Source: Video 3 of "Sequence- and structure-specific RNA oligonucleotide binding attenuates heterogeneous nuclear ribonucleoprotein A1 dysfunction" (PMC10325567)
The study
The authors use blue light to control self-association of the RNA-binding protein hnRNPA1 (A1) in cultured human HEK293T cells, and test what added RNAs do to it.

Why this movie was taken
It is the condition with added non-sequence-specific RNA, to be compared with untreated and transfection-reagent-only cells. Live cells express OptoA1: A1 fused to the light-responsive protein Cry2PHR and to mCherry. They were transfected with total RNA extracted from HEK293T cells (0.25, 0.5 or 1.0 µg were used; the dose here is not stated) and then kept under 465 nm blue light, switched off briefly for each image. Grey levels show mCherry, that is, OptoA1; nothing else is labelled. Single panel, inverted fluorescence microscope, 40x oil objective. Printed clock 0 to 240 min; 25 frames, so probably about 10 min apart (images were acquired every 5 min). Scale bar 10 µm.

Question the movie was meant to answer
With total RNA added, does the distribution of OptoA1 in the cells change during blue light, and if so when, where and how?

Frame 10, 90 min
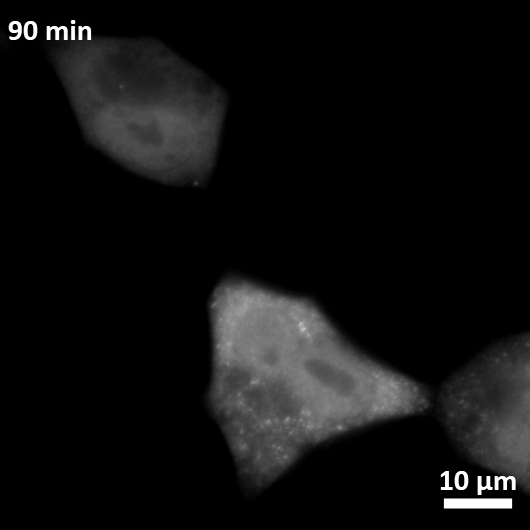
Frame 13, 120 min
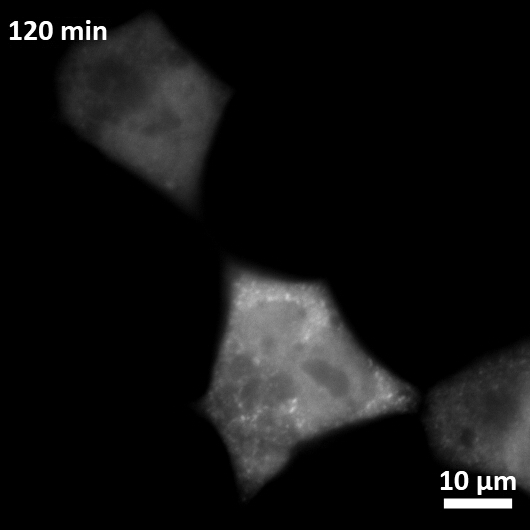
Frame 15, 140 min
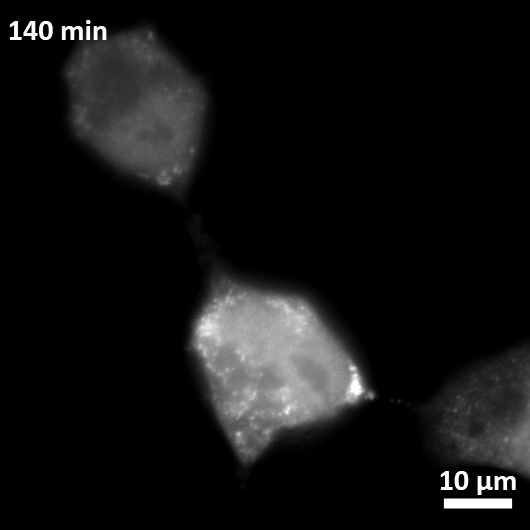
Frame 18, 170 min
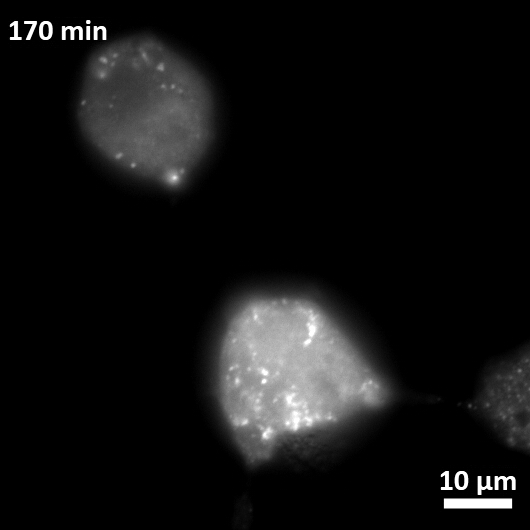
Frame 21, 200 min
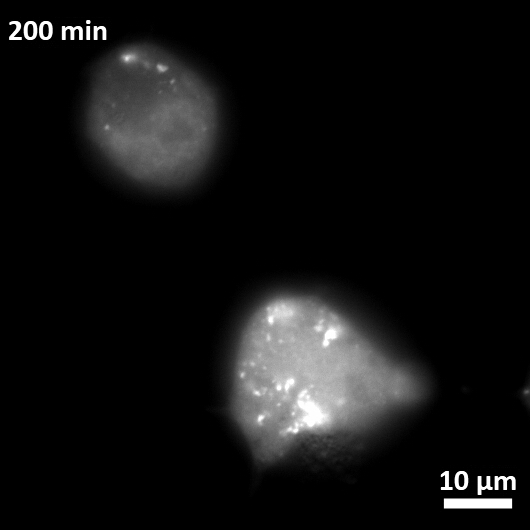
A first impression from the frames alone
Both cell-cell links give way and the cells contract within about 10-20 min, just as the dim cell first gains lasting clusters and the brighter cell's clusters coarsen. Seen: at 130 min the dim cell is angular and both links are in place. At 140 min the brighter cell's tip has pulled back to a thread, the dim cell is rounding and its peripheral puncta appear. By 150 min the dim cell's link is gone, and by 160 min clusters in the brighter cell are clearly larger. For roughly the previous 80 min clusters had changed only modestly. Inference: a shared trigger (mechanical release, medium evaporation or another osmotic change, temperature, phototoxicity, delayed RNA-transfection stress) may have crowded OptoA1 past a threshold. Loss of cell volume would explain why a cell that stayed below threshold for over two hours switches at the same moment as a brighter one. Established: hnRNPA1 accumulates in the cytoplasm under osmotic stress. If the trigger is physical, late coarsening would not measure the effect of RNA. Focus changed at about the same time and accounts for part of the sharpening.

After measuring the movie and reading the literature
Two cells round up as protein clumps grow
Two of three cells in view pulled in and rounded up within the same ten minutes and clumps of a light-controlled protein became more obvious in the fainter one, but in both cells the clumps had started beforehand, and what caused the rounding was not tested.

The tests that would decide the first reader's explanation, cell volume and other fields of the dish, cannot be run, so causes below are inference.

What is seen: 2 of 3 cells carrying the light-clustered RNA-binding protein OptoA1 round up between 130 and 140 min. The dim cell loses about 12-14% of its footprint and the bright one about 6%; projected brightness rises while total signal stays nearly constant, as when a spread cell becomes taller. A very faint strand between them, present from 110 min, is gone by 150. The contact with the third cell thins to a beaded thread lasting to about 180-190 min. Cells losing adhesion are known to round up and leave such threads (PMC10165398).

The third cell, cut by the field edge, does not shrink or brighten at 140 min. Afterwards it leaves the field, so later contraction cannot be judged. Its share of signal in spots does rise over 130-170 min, which counts against a purely local account, although its area and brightness at 140 speak against a dish-wide step.

Clusters precede rounding in 2 of 2 cells. In the bright cell, cluster signal doubles from 60 to 130 min and shows no jump at 140; larger clumps develop over 100-240 min, unevenly. Its brightest spot gains 1.5-fold over 130-160 min, and blur after 140 could hide a small step. In the dim cell, puncta at the lower tip are visible at 130 min while it is angular, the signal there having tripled since 110 min. A further 1.87-fold rise at 140 exceeds the 1.27-fold brightening, so a modest real effect of rounding in this one cell is open. Measured OptoA1 rises 3.2- and 4.7-fold over the movie, which may by itself bring a dim cell to clustering late.

By eye, untreated cells coarsen clusters at 60-90 min while spread. In 1 of 5 other movies, the reagent-only control, a cell rounds at 170 min and its existing specks become brighter clumps while neighbours do not change; its spot signal, too, began rising beforehand. Added RNA is therefore not required for this look.

The paper's Figure 1D shows this field at 0, 60, 120 and 240 min, skipping the event and already marking the dim cell as clustered at 60 min. I found no mention of rounding, but later text was only keyword-searched, imperfectly. Half-maximal clustering is 51.5 min, so the late event hardly touches the kinetics.

Verdict: rounding real in two cells; shared trigger unsupported; the tie to clustering is probably mostly gathering and projection.

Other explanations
1. Dish-wide osmotic, evaporation or temperature step crowding OptoA1 past a threshold: about 8%. For: two cells change in one interval, the third cell's spot share rises in the same period, hyperosmotic compression condenses many proteins (PMC7948973). Against: third cell has no area or median change at 140; puncta precede contraction; no bright-cell step; heated CO2 stage. The deciding test, other fields of the dish, cannot be run.
2. Rounding or local volume loss truly promotes clusters in the dim cell: about 15% as a contributor that matters. For: excess rise at 140; Video 2 rounding region spot signal 33.4 to 53.4 at 160-180 min, neighbours 90.5 to 82.6. Against: puncta start before in the dim cell, and in Video 2 the signal already rises 20.1 to 33.4 at 150-160, before its contraction; volume unmeasured.
3. Reverse order, clustering stresses cells which then round: about 15%. For: puncta precede rounding in 2 of 2; the paper links clusters to p-eIF2 and reduced translation. Against: the two cells carry very different cluster loads yet round together; clustered Video 1 cells do not round.
4. Focus or display alone: about 5%. For: edge blur and late saturation. Against: footprints, strands and rim puncta change and the third cell is not blurred.
5. Delayed RNA-transfection stress: about 5%. Against: same picture once without RNA; one movie per condition cannot exclude it.
Likelihoods overlap and need not sum to one.

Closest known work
Nearest opened: PMC10325567 (source): same field in Figure 1D, cluster kinetics; no account of rounding in the parts read. 
PMC10165398 (opened at passages): interphase cells losing adhesion actively round up and leave retraction fibres. Same morphology; no condensates.
PMC7948973 (opened at passages): review, osmotic volume compression rapidly and reversibly condenses many proteins. Same idea as the first reader's trigger; here no osmotic step or volume measure, and no reversal.
PMC7998649 (opened at passages): same OptoA1 system; cluster-linked death is a hypothesis there; the passages do not describe contraction with clustering.
PMC8712688 (opened at passages): sorbitol makes hnRNPA1 more cytoplasmic; supports the background statement.
PMC5482817, PMC7921423, PMC12661439: titles and openings only.
Left as new: only one dim cell's spot rise larger than its brightness rise during rounding, with one similar region in Video 2.

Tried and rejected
A dim-cell maximum of 163 at 120-130 min was the printed clock; spots were remeasured with it masked (a check replaces a check for that cell). First segmentation merged two cells at 130 min; redone by watershed. Spot counts at DoG>5 were noisy, so summed signal plus the view was used. Video 5: segmentation merges neighbours at 70-80 and from 170 min; only 90-160 is usable, spot share climbing 1.50 to 3.50 per cent at roughly constant footprint, so respreading was not tested. Video 2: the split is a fixed rectangle including part of a neighbour, and 200 min is out of focus. Absence of coupling in Videos 1, 4 and 7 is by eye, not measured. Volume, z-stacks, 5-min frames and other fields are unavailable. A search for rounding-triggered condensation gave no matching report in titles and openings.

